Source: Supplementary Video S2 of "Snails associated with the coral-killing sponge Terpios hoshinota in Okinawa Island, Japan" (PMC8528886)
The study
The authors examine small animals living with Terpios hoshinota, a thin (under 1 mm) dark encrusting sponge that overgrows live corals around Okinawa Island, Japan. They use field collections, microscopy of live material, histology and COI DNA barcoding.

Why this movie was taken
To follow live snail egg capsules lying in the tissue of the sponge, which here covers a coral skeleton (probably Montipora digitata, as in the related figure). It appears to be a time-lapse from a digital microscope (Dino-Lite) of a piece kept in the laboratory; no stain or fluorescent marker is mentioned. Single view, natural colour. The sponge surface carries trapped sand particles, and the paper mentions bubbles released from sponge tissue. Capsules measured about 1.2 mm across in histological sections. No clock or scale bar is printed. A related still series covers 13:30 to 24:00 on December 10, 2020; whether this movie spans exactly that period is unsure.

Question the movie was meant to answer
What, if anything, changes in the egg capsules and the sponge surface around them over time?

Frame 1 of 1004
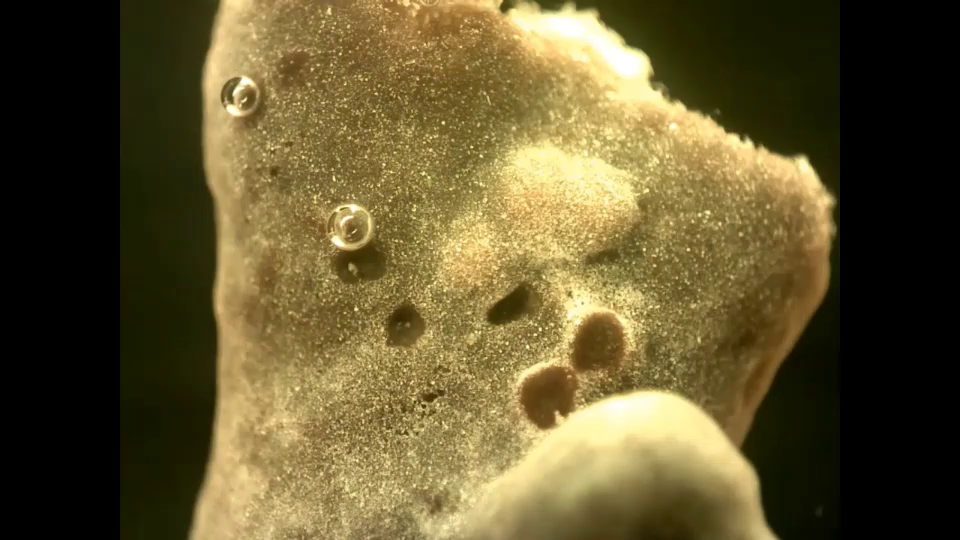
Three living partners share this fragment: a thin *Terpios* crust, the photosynthetic cyanobacteria known to crowd its tissue, and snail embryos in capsules set into it. In sponges generally, flagellated choanocytes draw water through tiny surface pores and expel it through larger oscula, while the contractile outer epithelium can narrow or widen those openings. The capsules depend on the host for shelter and perhaps concealment, and the embryos must get oxygen through the capsule wall or from water reaching its exposed face. The movie asks whether capsules open, close or get overgrown, and whether the surrounding sponge moves.

At the start, the sponge covers nearly the whole skeleton as a continuous skin, speckled with trapped sand. A pale, lobed mound with a warm tint rises under that skin, and it is the best candidate for a cluster of buried capsules, since something firm must be lifting the tissue there. Two flat, rounded, reddish-brown patches next to the bare coral knob carry no sand. They look like sponge surface whose grain cover has been displaced, although capsule tops lying flush with the surface cannot be excluded. The round and slit-like dark openings between mound and knob could be vacated capsules, oscula or holes in the skeleton; small pale material lies within two of the openings. A cluster of finer pits may be part of the sponge's canal system. Two bubbles cling to the surface, consistent with oxygen from symbiont photosynthesis, although trapped air is possible. No hatching or contraction can be judged yet.

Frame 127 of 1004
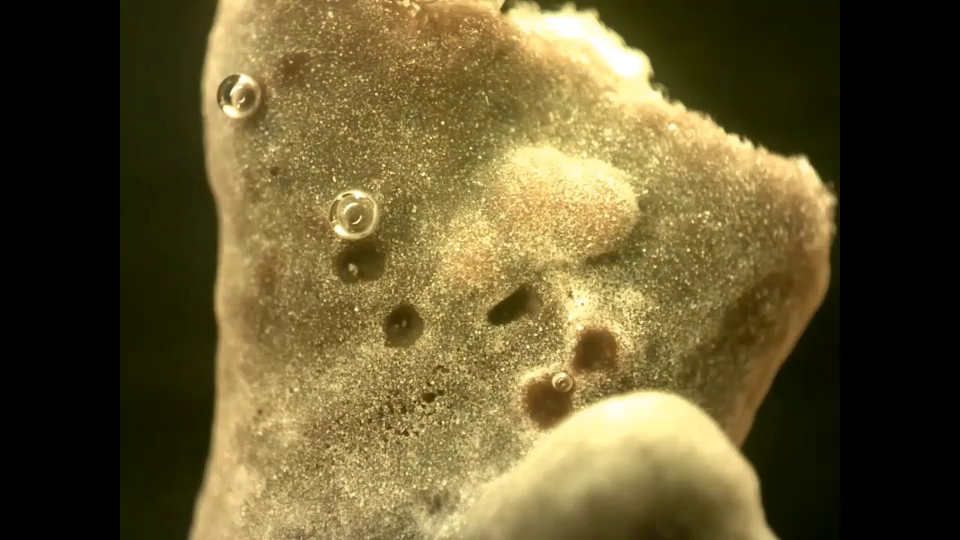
The sponge skin closes in on the two bare patches while it stretches over the mound. The sand-speckled margin encroaches on both patches, taking away roughly a quarter to a third of the larger one, and the pale notch in the one touching the knob is lost. This is probably the outer epithelium spreading with its trapped grains, which seems quicker than tissue growth would allow. Over the mound the opposite happens: grains move steadily outward from each lobe, so that the skin over the crowns gains about a fifth in area. Buried capsules that are slowly swelling or rising would do this, though skin tension alone could too.

The skin between the side edge and the mound also makes one small twitch. Around the larger bubble the surface draws together, reaching its limit near frame 105, then starts to slacken; the bubble shifts with it and a small pit near the side edge narrows. Movement toward one region followed by return points to a local contraction of the epithelium.

The three larger dark openings hold their shapes, although a pale speck in the round one shifts a little. The fine pits nearby become more distinct, suggesting that canal or pore spaces there are opening. A new bubble grows where the bare patches meet and the older ones enlarge. Gas release fits cyanobacterial photosynthesis under the lamp, though water degassing as it warms remains possible. No hatching is visible.

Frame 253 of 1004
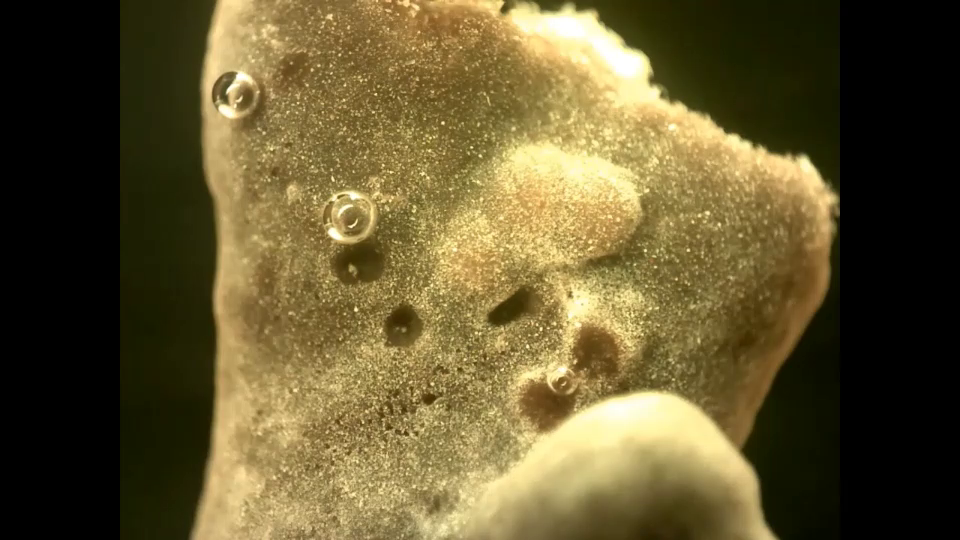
The sponge skin relaxes from its twitch, stops closing over the bare patches, and goes on stretching over the mound. Around the larger bubble the surface slides back to near its earlier position by about frame 180. A small pit near the side edge closes just after that contraction, then fine pits begin to open again there. The patch farther from the coral knob widens slightly, and both patch margins become ragged as grains scatter across them. Growing tissue would not readily retreat like this, so the earlier narrowing looks more like reversible movement of the skin than permanent overgrowth.

The mound's lobes keep spreading: the skin over their crowns gains roughly another fifth in area while tissue farther off barely moves. Such a local and steady expansion is hard to explain by general swelling of the canals, and buried capsules enlarging or emerging fit it better.

The three dark openings keep their shapes, the speck in the round one still shifts about, and the pits near the knob persist. Pale, fluffy clumps build up on either side of the larger bubble, where the skin has just contracted. They could be mucus-bound sediment or waste; in another sponge, local contractions close the inlet pores and shed such clumps (PMC9473484). All three bubbles keep enlarging, so gas release continues. No hatching is visible.

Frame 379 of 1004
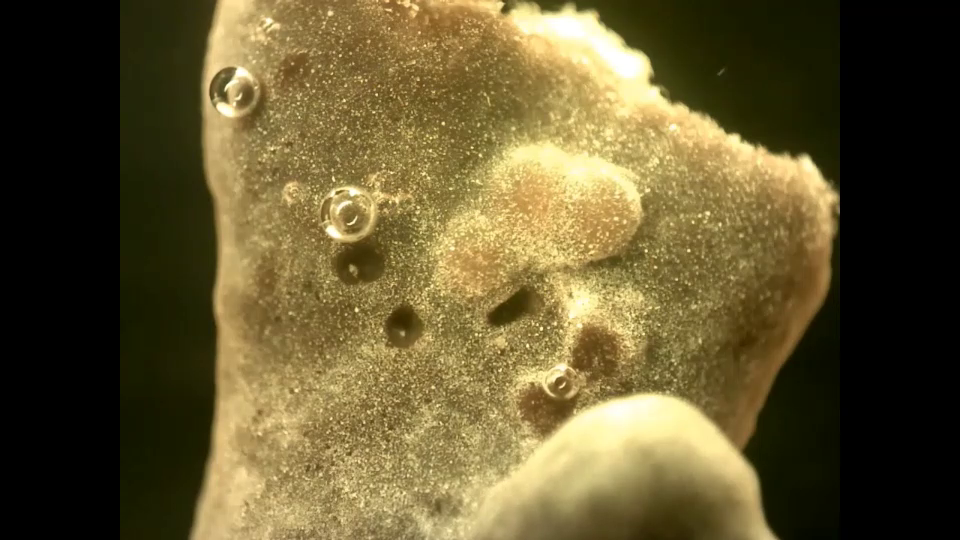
The sponge closes the fine pits in its skin during a brief local contraction. The pits shrink gradually at first; the largest is still open well past mid-interval, then narrows quickly, and by the end about two thirds of the open pit area is gone. As they close, the surrounding skin slides a short way toward the coral knob, by about two hundredths of a capsule width, and stops near frame 370. Closing pores and sliding skin at the same place and time point to contracting epithelial cells, as around the larger bubble earlier. Closure should cut local water flow, though no flow is visible here.

The three larger dark openings keep their size throughout, with only the loose speck in the round one moving. That contrast makes them more likely cavities held open by a stiff wall, perhaps vacated capsules or holes in the skeleton, than contractile oscula.

The mound meanwhile resolves into plumper lobes with sparser sand on their crowns, as grains continue to travel outward from each one. Separate centres of spreading fit skin stretched over several buried capsules better than one water-filled canal space.

Pale specks collect on the bare patch farther from the knob, and the bubbles enlarge slightly. No hatching is visible.

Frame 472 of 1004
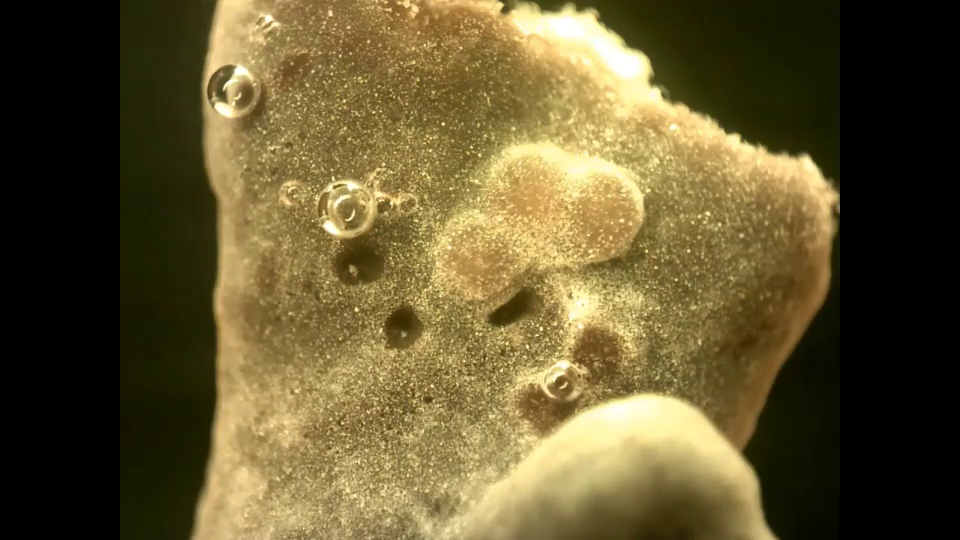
The sponge skin draws more tightly over the raised mound, which now stands out as three rounded domes separated by clearer grooves. The change is gradual, and sand thins over the crowns while staying denser in the grooves, as expected if a stretched epithelium is settling over firm bodies. Their similar rounded forms, and grains spreading from three separate centres, make buried egg capsules the strongest candidate. Because the outer outline also creeps outward, slow swelling of the capsules is probably part of the cause.

The dome beside the slit-like opening encroaches slightly on its rim, narrowing it a little. In the round opening the pale speck again shifts back and forth while the wall stays nearly fixed. That suggests an open cavity holding a loose particle or small animal, moved by weak flow or by itself.

The skin around the closed pits slides back toward its earlier position, and one small pit reopens early and persists, so the closure was reversible. A second small twitch begins near frame 440 in the skin beyond the pit field, farther from the domes, which suggests that contraction may travel or arise at more than one site. Tiny bubbles appear in the fluffy clumps, showing continued gas release. No hatching is visible.

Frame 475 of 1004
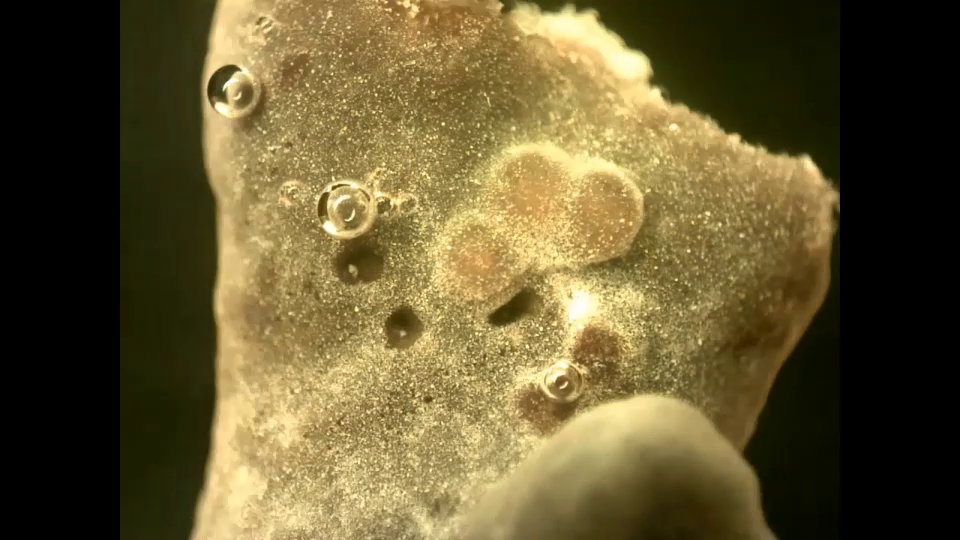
Neither the sponge nor the presumed capsules visibly move over these three frames. The three domes keep their outlines and grooves, the slit and round openings keep their rims, the pale speck stays put, the reopened pit remains open and the bubbles do not measurably grow. The epithelium is therefore holding its shape, in keeping with the slow pace of its earlier movements, and no hatching is visible.

The lamp angle or intensity shifts abruptly, dimming the bare coral knob and brightening the patch beside the slit, so neither change shows tissue activity. Under the new light the domes show a more even, warm-toned interior through their thin skin, compatible with egg or embryo masses inside capsules, although individual embryos cannot be resolved.

The sand had already spread off the crowns under the earlier, steady light, so the stretching of the skin does not depend on this change.

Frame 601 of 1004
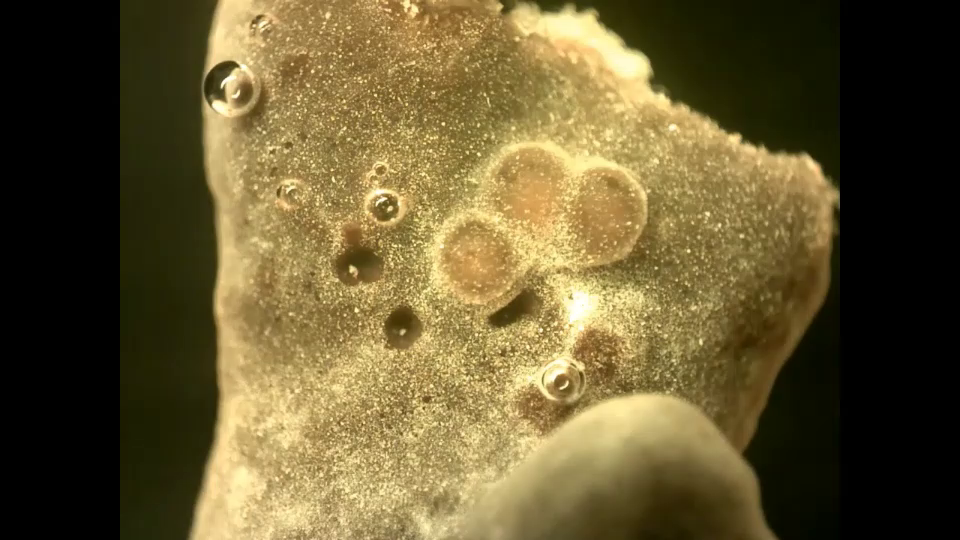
The capsules swell or rise beneath the sponge skin, which spreads away from the crowns of the three domes. Sand gradually leaves the crowns and gathers in a rim around each, most clearly on the dome beside the slit, whose warm-toned top becomes broader and sharper-edged. The skin over the crowns gains about a fifth to a third in area in this interval. Because each dome's outer outline moves outward too, capsule swelling is now my best guess for the driver; active retraction of the epithelium could add to it, since the crowns bare faster than the outlines grow. Thinner cover could ease oxygen supply to any embryos. No capsule opens.

The largest bubble detaches abruptly near frame 497, uncovering a sand-free, reddish-brown patch of tissue like the flat patches near the knob. This suggests that such patches are sponge surface from which something has displaced the sand, such as a bubble. The small bubble beside it enlarges, partly by apparently merging with its neighbour, while gas release continues. The three openings persist, the loose speck still shifts in the round one, and the tiny pits near the side edge widen slightly.

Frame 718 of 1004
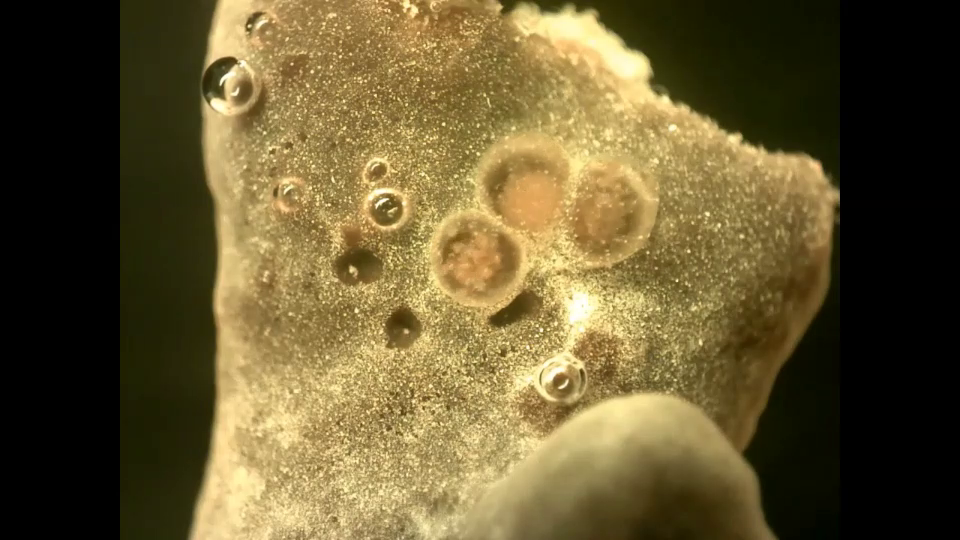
The capsules swell faster and become clear windows onto their contents, which makes the three domes convincing egg capsules. The outermost capsule's free edge moves out about as far in this interval as in the whole movie before it. The sand veil spreads with the growing walls until the crowns are almost bare. Beneath it, a darker, clearer zone opens between each outer wall and its warm-toned contents. It spreads gradually from small crescents, and becomes nearly a full ring in the capsule beside the slit. Late in the interval that capsule and the outermost one resolve into lumpy masses, probably clustered embryos or larvae, while the middle capsule's mass stays smooth.

The wall moves outward and the embryo mass does not fill the new space, so fluid is probably entering between them. Swelling therefore explains more here than skin retraction, which could uncover a capsule but not lift its wall off its contents. In other gastropods, capsule swelling can precede hatching, but no wall ruptures and no larva leaves here.

In the sponge skin, a field of fine pits reopens between the round opening and the coral knob, again suggesting reversible pore control. The bubbles enlarge modestly.

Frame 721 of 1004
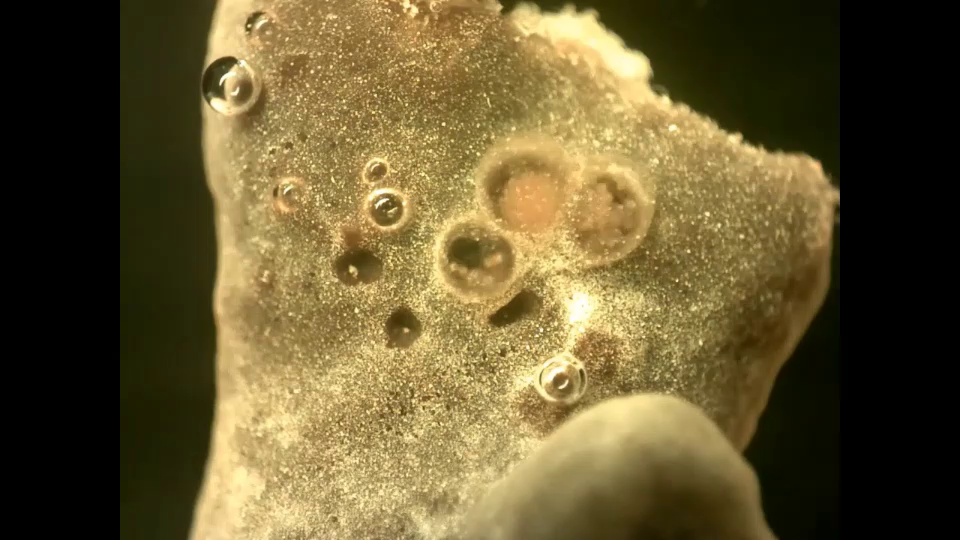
The capsule beside the slit appears to hatch. It holds still at first, then within a single frame step loses most of its lumpy contents. A dark cavity replaces them, only a few clumps remain along the side toward the slit, and the outer wall draws inward. Losing contents and girth together suggests that a pressurised capsule opened and its elastic wall recoiled as fluid and larvae left, which supports fluid uptake as the cause of the earlier swelling. The exit and any swimming larvae fall between frames, so release is inferred; collapse or settling of the mass would not easily explain the shrinkage.

The outermost capsule narrows slightly in the same step, and dark gaps split its mass into clumps, so it has probably begun releasing too. The middle capsule keeps its smooth mass, perhaps younger embryos, and its small outline change may come from its neighbours slackening.

The new cavity resembles the older round openings with pale remnants, strengthening their reading as vacated capsules. Sponge pores and bubbles barely change, so no general tissue contraction accompanies the event.

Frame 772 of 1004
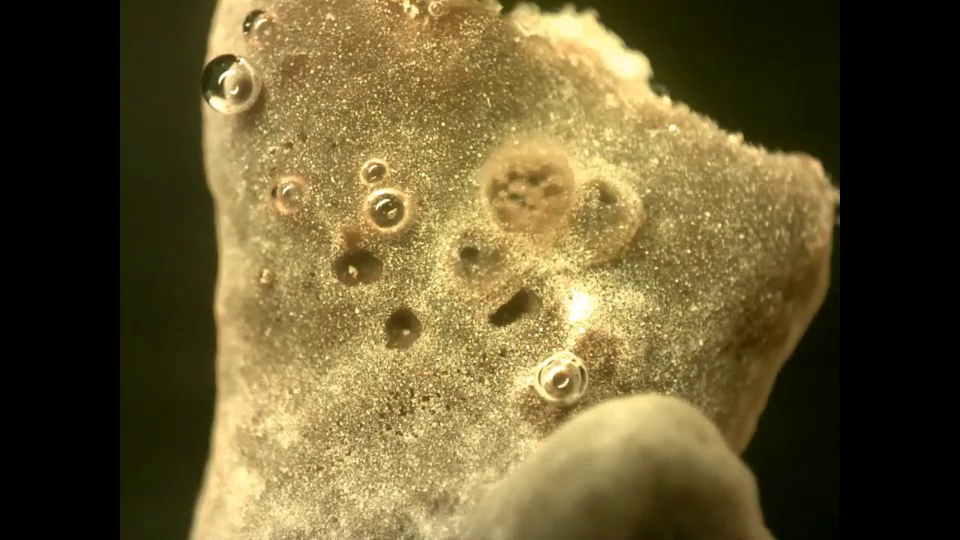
The remaining capsules are emptying in turn. The outermost capsule loses girth first, by frame 723, while its clumps are still inside; then near frame 727 the whole mass is gone in a single step, leaving a translucent shell with one dark spot on its upper flank. Fluid may therefore escape before the embryos do. That spot lies where a dark crescent had already appeared before release, so it could be a clear window or a preformed exit. Some other snails' capsules have an apical aperture through which larvae hatch (PMC7471954).

The capsule beside the slit loses its last large clumps just as early, then shrinks slowly as sand moves back over its rim and its dark hole narrows. Sand starts inward as soon as each capsule deflates, so the slackening wall probably carries the sponge skin with it.

The middle capsule keeps swelling a little while its neighbours deflate. Its contents turn from smooth to granular, spread gradually into the clear zone, then from about frame 763 break into separate clumps with dark gaps across the whole capsule. Larvae or embryos loosening before release would explain this, since the outermost capsule looked similar just before emptying. My suggestion that its embryos were younger now needs softening: they lag only slightly. No swimming larvae are visible, and the sponge's pits and older openings persist.

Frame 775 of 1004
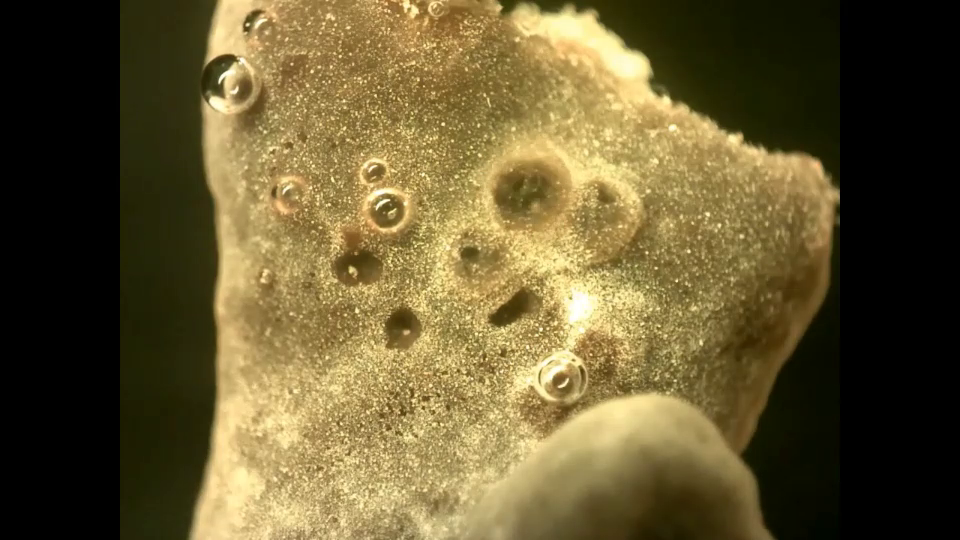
The middle capsule now appears to hatch, completing the sequence across all three. Within three frames its separate, warm-toned clumps give way to a dark cavity holding a few small fragments, and its rim draws inward slightly. As in the capsule beside the slit, losing contents and girth together fits larvae and fluid leaving through an opening while the stretched wall recoils. The preceding break-up of its mass was therefore probably embryos or larvae separating shortly before release. Larvae in flight are not visible, so release is inferred.

The two emptied capsules and the sponge's pits and older openings hold still, so each capsule probably opens on its own schedule, without a sponge contraction forcing it.

The fresh cavity is a broad dark window with no distinct exit hole. The single dark spots in the other two capsules may therefore be what remains of such windows as skin and sand close in, and need not mark exits.

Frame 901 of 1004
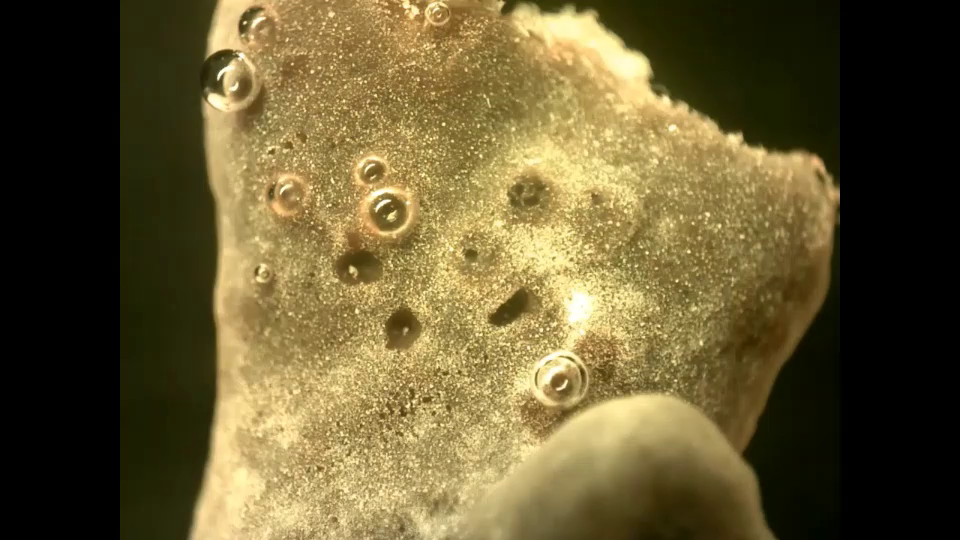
The sponge is reclaiming the surface over the emptied capsules. The middle capsule's dark window shrinks to roughly half its width, quickly at first and then more slowly, as its pale collar narrows and sand closes around it; the skin over it loses about a third of its area, half of that in the first 40 frames. The early phase probably reflects the slack wall sinking as residual fluid leaves, with stretched skin recoiling over it, and the later phase sponge epithelium creeping inward with its grains. Pale strands or fragments remain inside, perhaps unhatched embryos or folded capsule wall.

The two capsules that emptied first follow the same course. The outermost flattens, its outline fades into the skin and its hole dwindles to a speck; the hole beside the slit also narrows. The middle window's shrinkage towards a similar small hole supports reading these as remnants of larger windows.

The three older openings barely change, although the loose speck still shifts in the round one. If they are vacated capsules, they are not closing as these are, so that reading now needs softening. The skin between the slit and the knob makes another small twitch near frame 880, but the pits near the knob and near the side edge stay open, so closure over the capsules is local.

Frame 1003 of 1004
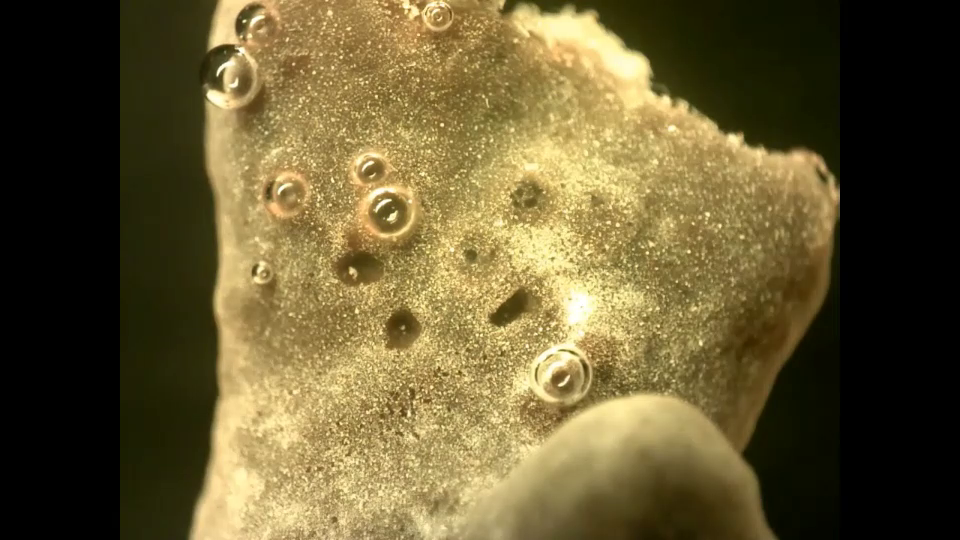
The sponge seals the small pits near its side edge during another local contraction, while the emptied capsules go on fading into its surface. The pits stay open through about the first half, then shrink from about frame 955 and are no longer visible by the end. Over the same frames the skin between them and the middle capsule slides together in much the way it did around frame 105, by only a few hundredths of a capsule width. Contracting epithelium around canal or pore openings is therefore the likely cause, as in the previous closure. A pale haze gathers beside the site as they close, perhaps mucus or shed debris; another sponge closes its inlet pores and sheds mucus-bound waste in this way (PMC9473484). The pit field near the coral knob remains open, so control looks local.

The middle capsule's window narrows only a little more and its contents blur. The outermost capsule's hole is now barely distinguishable, and the one beside the slit stays small and faint. This slower phase fits sponge skin and sand settling over slack walls, although complete sealing is not shown. The three older openings persist, so not every cavity here closes on this timescale. Bubbles enlarge slightly, so gas release continues to the end.

